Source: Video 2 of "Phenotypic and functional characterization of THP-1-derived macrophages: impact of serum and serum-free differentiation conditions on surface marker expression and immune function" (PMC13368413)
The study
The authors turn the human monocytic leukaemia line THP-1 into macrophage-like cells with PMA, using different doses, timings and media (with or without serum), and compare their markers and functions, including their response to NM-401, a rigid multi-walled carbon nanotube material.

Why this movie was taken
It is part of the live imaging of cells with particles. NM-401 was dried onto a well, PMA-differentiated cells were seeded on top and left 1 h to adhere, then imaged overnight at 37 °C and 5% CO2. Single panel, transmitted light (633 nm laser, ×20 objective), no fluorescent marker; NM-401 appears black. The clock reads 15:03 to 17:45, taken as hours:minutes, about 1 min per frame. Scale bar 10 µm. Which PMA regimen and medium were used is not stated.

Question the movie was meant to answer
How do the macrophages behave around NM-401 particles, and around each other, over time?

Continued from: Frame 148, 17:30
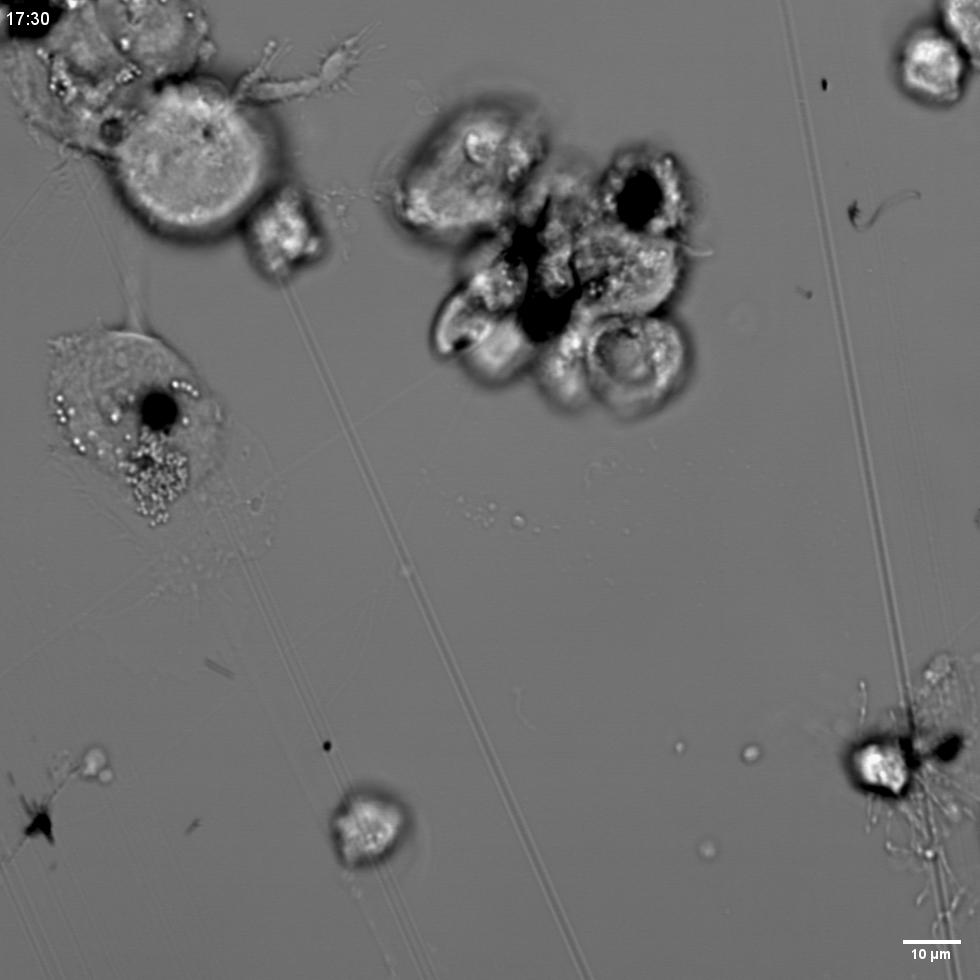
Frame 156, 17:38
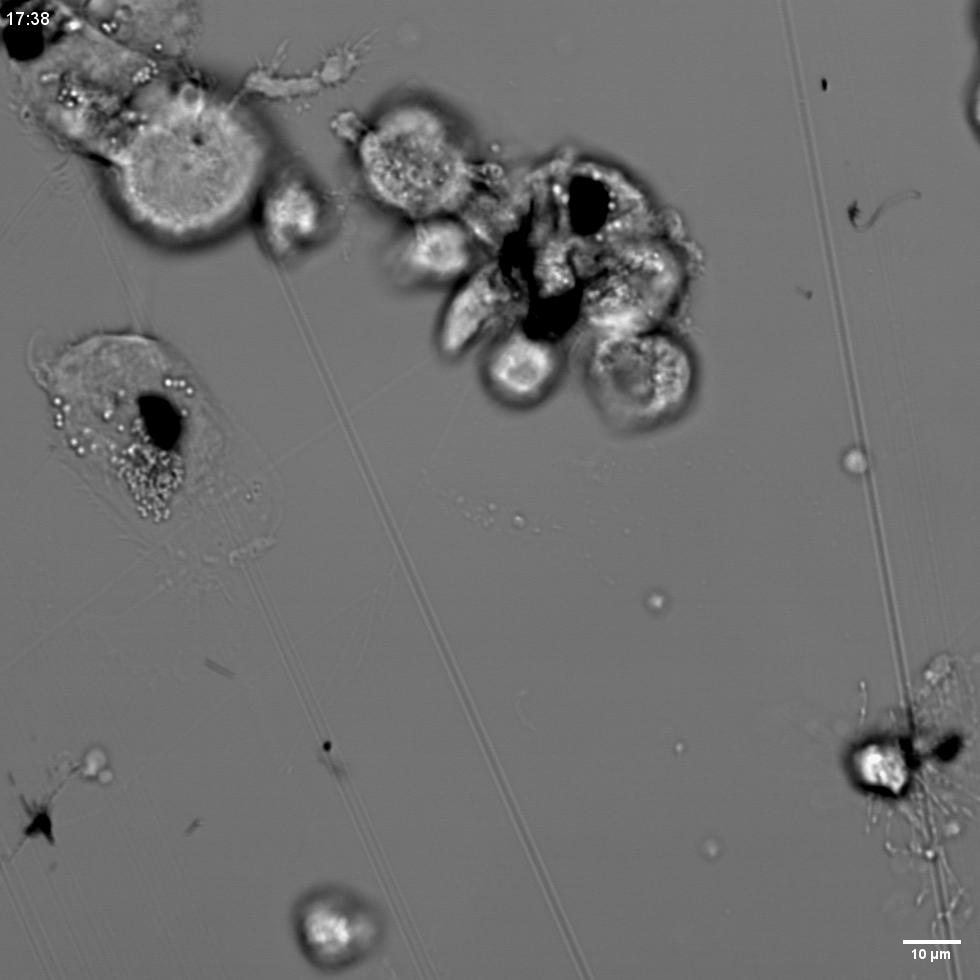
The cells around the NM-401 core are again redistributing between probing and retreat, while the outer agglomerate stays with its host. That cell raises a pointed ruffle at 17:33, then broadens over the core's upper edge as the particle moves about 8 µm inward. Bright granules still border it, further support for uptake, with sealing unproven. The balloon-like cell shifts about 11 µm outward on a bent stalk, throws out thin veils by 17:37 and folds them into a knob, so protrusion again fails to become lasting spreading. A lower-flank cell extends a ruffled foot at 17:34, then disappears into the core; another round cell emerges on the opposite flank.

In the spread macrophage, the black disc lengthens back into an oval, strengthening tipping or unstacking over fusion. The lower-right rounded cell's internal outline persists after its neighbour withdraws, making overlap with that neighbour less likely.

The solitary cell advances about 18 µm. By contrast, the particle-bearing cell among the beaded fibres has held one position since about 15:53, its bright body slowly shrinking, so retention there may reflect immobility or injury rather than active capture.

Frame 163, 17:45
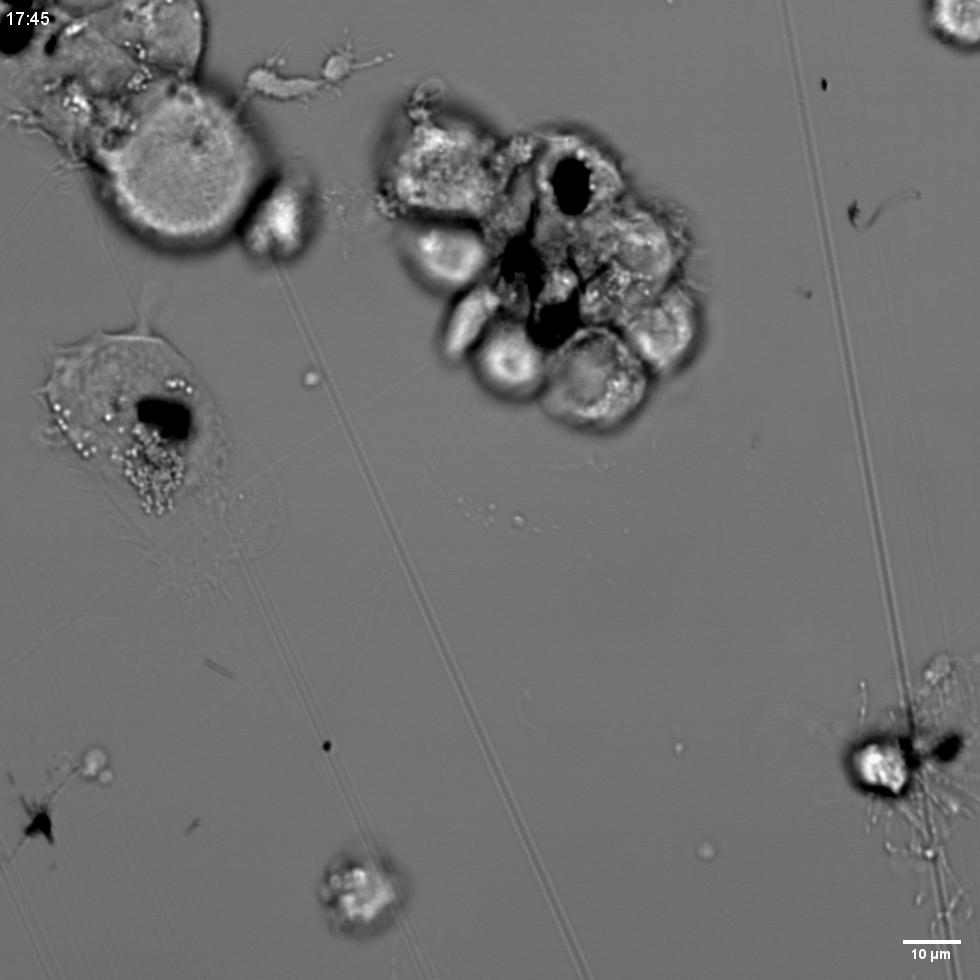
The NM-401 core packs its cells together again as the movie ends. The balloon-like cell broadens outward and blurs by 17:41, then settles beside the outer agglomerate's host. At 17:43–17:44 it raises a ring-like ruffle, possibly a macropinocytic cup, which collapses by 17:45. The host contracts into a compact collar, and its granule-bordered particle moves with it, supporting uptake; sealing remains unproven. The cell with the internal outline slides about 8 µm against the core, carrying the outline with it, so a nucleus or vacuole is likelier than overlap. Another round cell emerges on the right flank from 17:43.

In the spread macrophage, the black body turns crosswise, further evidence for tipping over fusion, while the margin sharpens into points, suggesting local tension. The solitary cell advances about 7 µm but becomes lumpy from 17:41, probably through blebbing; early injury is possible. The particle-bearing cell at the lower right stays still.

Overall, NM-401 organises a persistent yet reversible gathering, with uptake varying between cells.

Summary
PMA-differentiated THP-1 macrophages meet NM-401 by crawling, ruffling and wrapping it, while actomyosin contraction probably pulls on particles and neighbours. At 15:03 the cells are mostly dispersed, some already bearing agglomerates. From 15:22 mobile cells, some hauling NM-401, gather, and by 15:48 they are drawn against the central macrophage. Around 16:01 the cluster becomes three-dimensional, probably because mutual pulling exceeds adhesion to the glass.

From 16:08 one cell encloses the outer agglomerate and keeps it, apart from ambiguous views around 16:53, until 17:45. Linked dark material stays in the core, surrounded by several cells that protrude, leave and mostly return. Away from the core, a spread macrophage draws two black bodies from about 16 µm apart at 15:03 to contact by about 16:12; they part from about 16:34 and overlap again from 17:12, more like separate phagosomes than a fused one. The upper-left macrophage, joined to it by a thinning waist, retracts into a dome by 16:30 and never visibly divides. The solitary cell repeatedly constricts, reverses and advances. Two cells stop: the lower-right particle-bearing cell from about 15:53, and a granular cell that leaves the core and almost freezes from 16:31.

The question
The movie answers this partly. Macrophages carry, wrap, share or abandon NM-401, and they form a reversible multicellular gathering around linked material. Compare 15:03 with 15:48 for assembly, and 16:14, 17:06 and 17:45 for persistence. The outer agglomerate's rim at 16:14 and 17:45 supports uptake by one cell, while the core's material is shared. The star-shaped particle, unmoved at 17:45 after a cell crossed it around 17:00, shows that contact need not bring capture, and the motionless lower-right cell shows that keeping a particle need not mean active capture. In the paper's other movie, a cell likewise takes up a large black agglomerate and carries it for hours.

The movie cannot prove sealing, because it is a single unlabelled plane. With one main cluster and no particle-free control, it cannot separate attraction to NM-401 from ordinary cell–cell adhesion, nor establish toxicity.

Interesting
1. The upper-left macrophage's flanks draw in from 16:14, then it rounds within about 5 min, from 16:25 to 16:30, and is still domed at 17:45 with a beaded process. This could be contractile detachment, injury or arrested mitosis. I am confident of the rounding, not its cause. A domed cell in the paper's other movie flattens over several hours, so this shape alone does not mean death. Test with DNA and viability dyes, a myosin reporter and particle-free controls.

2. In the particle-bearing spread macrophage, bright granules stay beside the black material from 15:03 to 17:45. They could be lysosomes gathered near phagosomes, or lipid droplets. The association is clear, their identity is not. Test with LysoTracker, a neutral-lipid dye and a galectin-3 reporter for lysosomal rupture, in z-stacks.

3. The solitary small cell, which left the cluster around 15:35 without obvious NM-401, pinches into dumbbells and rejoins, at 16:12–16:14 shifting its volume into the front lobe. This may be contraction-driven amoeboid movement by an incompletely differentiated cell. I am moderately sure of the mechanism. Test with actin and myosin reporters, blebbistatin or ROCK inhibition, and CD14 or CD11b staining after tracking.

